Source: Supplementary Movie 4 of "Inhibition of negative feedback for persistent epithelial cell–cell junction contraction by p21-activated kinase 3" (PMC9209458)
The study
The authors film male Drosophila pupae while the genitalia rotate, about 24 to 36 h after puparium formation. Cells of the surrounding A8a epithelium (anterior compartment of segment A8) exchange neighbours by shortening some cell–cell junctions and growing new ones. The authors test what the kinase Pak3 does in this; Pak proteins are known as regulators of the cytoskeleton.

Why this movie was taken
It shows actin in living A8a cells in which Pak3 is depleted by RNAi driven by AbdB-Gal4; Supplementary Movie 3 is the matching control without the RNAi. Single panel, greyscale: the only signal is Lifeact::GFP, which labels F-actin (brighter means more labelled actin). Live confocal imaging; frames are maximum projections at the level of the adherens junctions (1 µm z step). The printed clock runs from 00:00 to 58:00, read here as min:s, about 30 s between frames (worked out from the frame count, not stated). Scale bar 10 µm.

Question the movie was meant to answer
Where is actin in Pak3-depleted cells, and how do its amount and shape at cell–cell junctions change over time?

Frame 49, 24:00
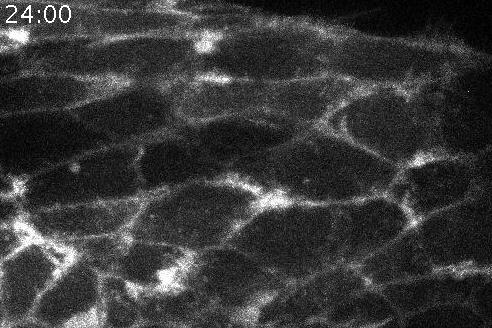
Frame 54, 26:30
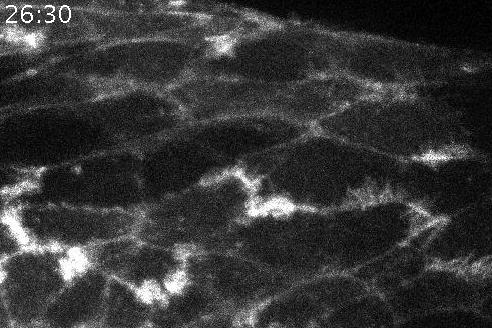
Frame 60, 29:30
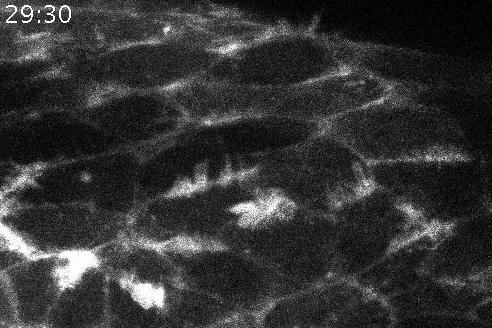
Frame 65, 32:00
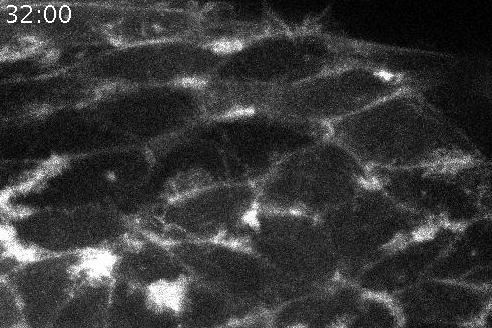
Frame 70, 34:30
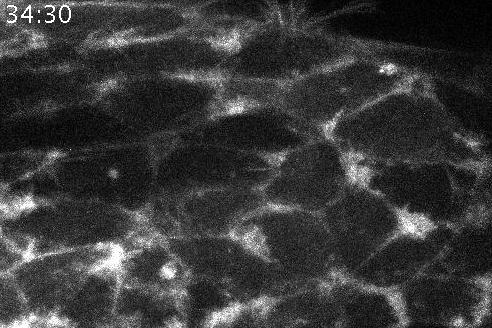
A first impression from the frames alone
Spikes seen over the darker cell may belong to the brighter neighbour that reaches across it. The notes read these one-sided fringes mainly as protrusions of the cell they lie over. Cells in this sheet differ lastingly in background Lifeact level, and the upright, roughly evenly spaced spikes at 28:30-30:30 lie over a conspicuously dark cell. If that darkness means low reporter level, bright spikes over it are more simply explained as bundles from the brighter cell pushing over or into its neighbour. That would make them invasive intercellular protrusions rather than fibres in the receiving cell. Contrast also favours seeing spikes over dark cells, so the asymmetry itself may be partly a detection bias.

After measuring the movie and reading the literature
Actin spikes do not clearly favour dim cells
Actin spikes do stand over one dim fly cell beside a brighter one, but counted across the movie they lie over dim cells no more often than over bright ones, so brightness does not tell us which cell makes them.

The test that would decide this finding, two-colour mosaic labelling with a membrane marker, cannot be run on these movies. The test that could be run, counting spikes against cell brightness, came out against it.

An actin protrusion at a cell-cell border can be built by either cell. The first reader saw upright spikes over a dark cell and proposed that the brighter neighbour owns them.

What is seen: at frames 57-64 spikes rise over the upper cell; one lasts about four minutes and peaks at 130 grey levels over about 30. The upper cell reads 20-26, the lower 37-44. Such differences last: ranks correlate 0.79 over ten minutes. Spacing is not regular.

What was counted: if brighter cells owned the visible spikes, these should gather over darker cells, most where brightness differs most. Persistent spike events lay over the darker cell in 170 of 318, 89 of 177 and 43 of 99 cases as contrast rose, against 51, 54 and 57 % expected from area. The last is a deficit (p=0.011, optimistic because events cluster). The control shows no excess either: 218 of 344 at the highest contrast, 60 % expected. The detector is unspecific, with many events in deep cell interiors, so a modest bias could be hidden.

Pixel measures are mixed. Uncorrected spike pixels are even in the main movie. Corrected for false detections, ratios are 1.2-1.4, and 1.71 (1.07-2.78) in the strictest case; the control gives 1.66 at high contrast but 0.76 at moderate contrast. The broad fringe signal looked one-sided, but quiet borders show the same tilt; without it the ratio is about 1 except 1.26 at the highest contrast.

So the reading as a general rule is not supported. For the focal spikes the owner is unknown: dark-dark borders also reach their brightness (5.4 % of pixels above 130), and by eye the control has fingers over very dark cells, which the brighter cell could have made.

The source paper reports the protrusions fully, finds E-cadherin on about 75 % of small control ones, and suggests membrane unfolding rather than penetration. Its Lifeact figures do not assign owners. Elsewhere mosaic photoconversion settled the same question: in zebrafish endothelium protrusions of one cell lay over the other in 24 of 28 events.

What remains is a fair caution: a one-colour movie cannot say which cell a one-sided fringe belongs to.

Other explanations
1. Spikes come from the brighter neighbour (first reader; about 50 % for this event, about 25 % as the general rule). For: lasting brightness differences, dim dark-dark borders, control fingers over very dark cells, corrected pixel ratios at high contrast. Against: event counts; 5.4 % of dark-dark border pixels exceed 130, the focal peak, with a 99th percentile of 190, so dark cells can make signals this bright.
2. Spikes are the darker cell's own bundles (about 30 % for this event). Compatible with all counts; no direct support.
3. Both cells fold or interdigitate together (about 20 % for this event). For: E-Cad-positive protrusions in Supplementary Movie 6 and Fig. 4c, and the paper's "membrane unfolding". Not tested here.
4. Darkness reflects depth rather than reporter level: not excluded from a maximum projection.

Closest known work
PMC6119192 (opened, passages), nearest: mosaic photoconversion of an F-actin label in zebrafish endothelium showed the junction-based protrusion of one cell over the other in 24 of 28 events. Same: the ownership question, decisively tested. Different: vessels, leading-edge lamellipodia, no Pak3. Left as new here: only the untested possibility of the same in A8a.
PMC10173786 (opened, passages): Arp2/3-dependent lamellipodia-like protrusions at MDCK adherens junctions; cultured mammalian cells.
PMC9209458 (source, opened): same structures, ownership not tested.
PMC5738342, PMC7815704 (abstracts only): junction-associated intermittent lamellipodia in endothelium.

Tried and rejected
My first draft leaned towards the brighter cell; the event count went against that and I lowered it. Regression of fringe excess (own -0.11, neighbour +0.48) looked supportive but quiet borders show the same tilt and flares may raise local background. First ridge detector was noise-dominated and missed visible spikes. The longer line filter marked the focal spikes; rerun with border exclusion. A check failed on a code error. Segmentation is automatic with some false splits; events on one flare are not independent, so p values in a check are optimistic, including the one against the finding. Contrast bins differ between runs only in which border-frames pass filters.

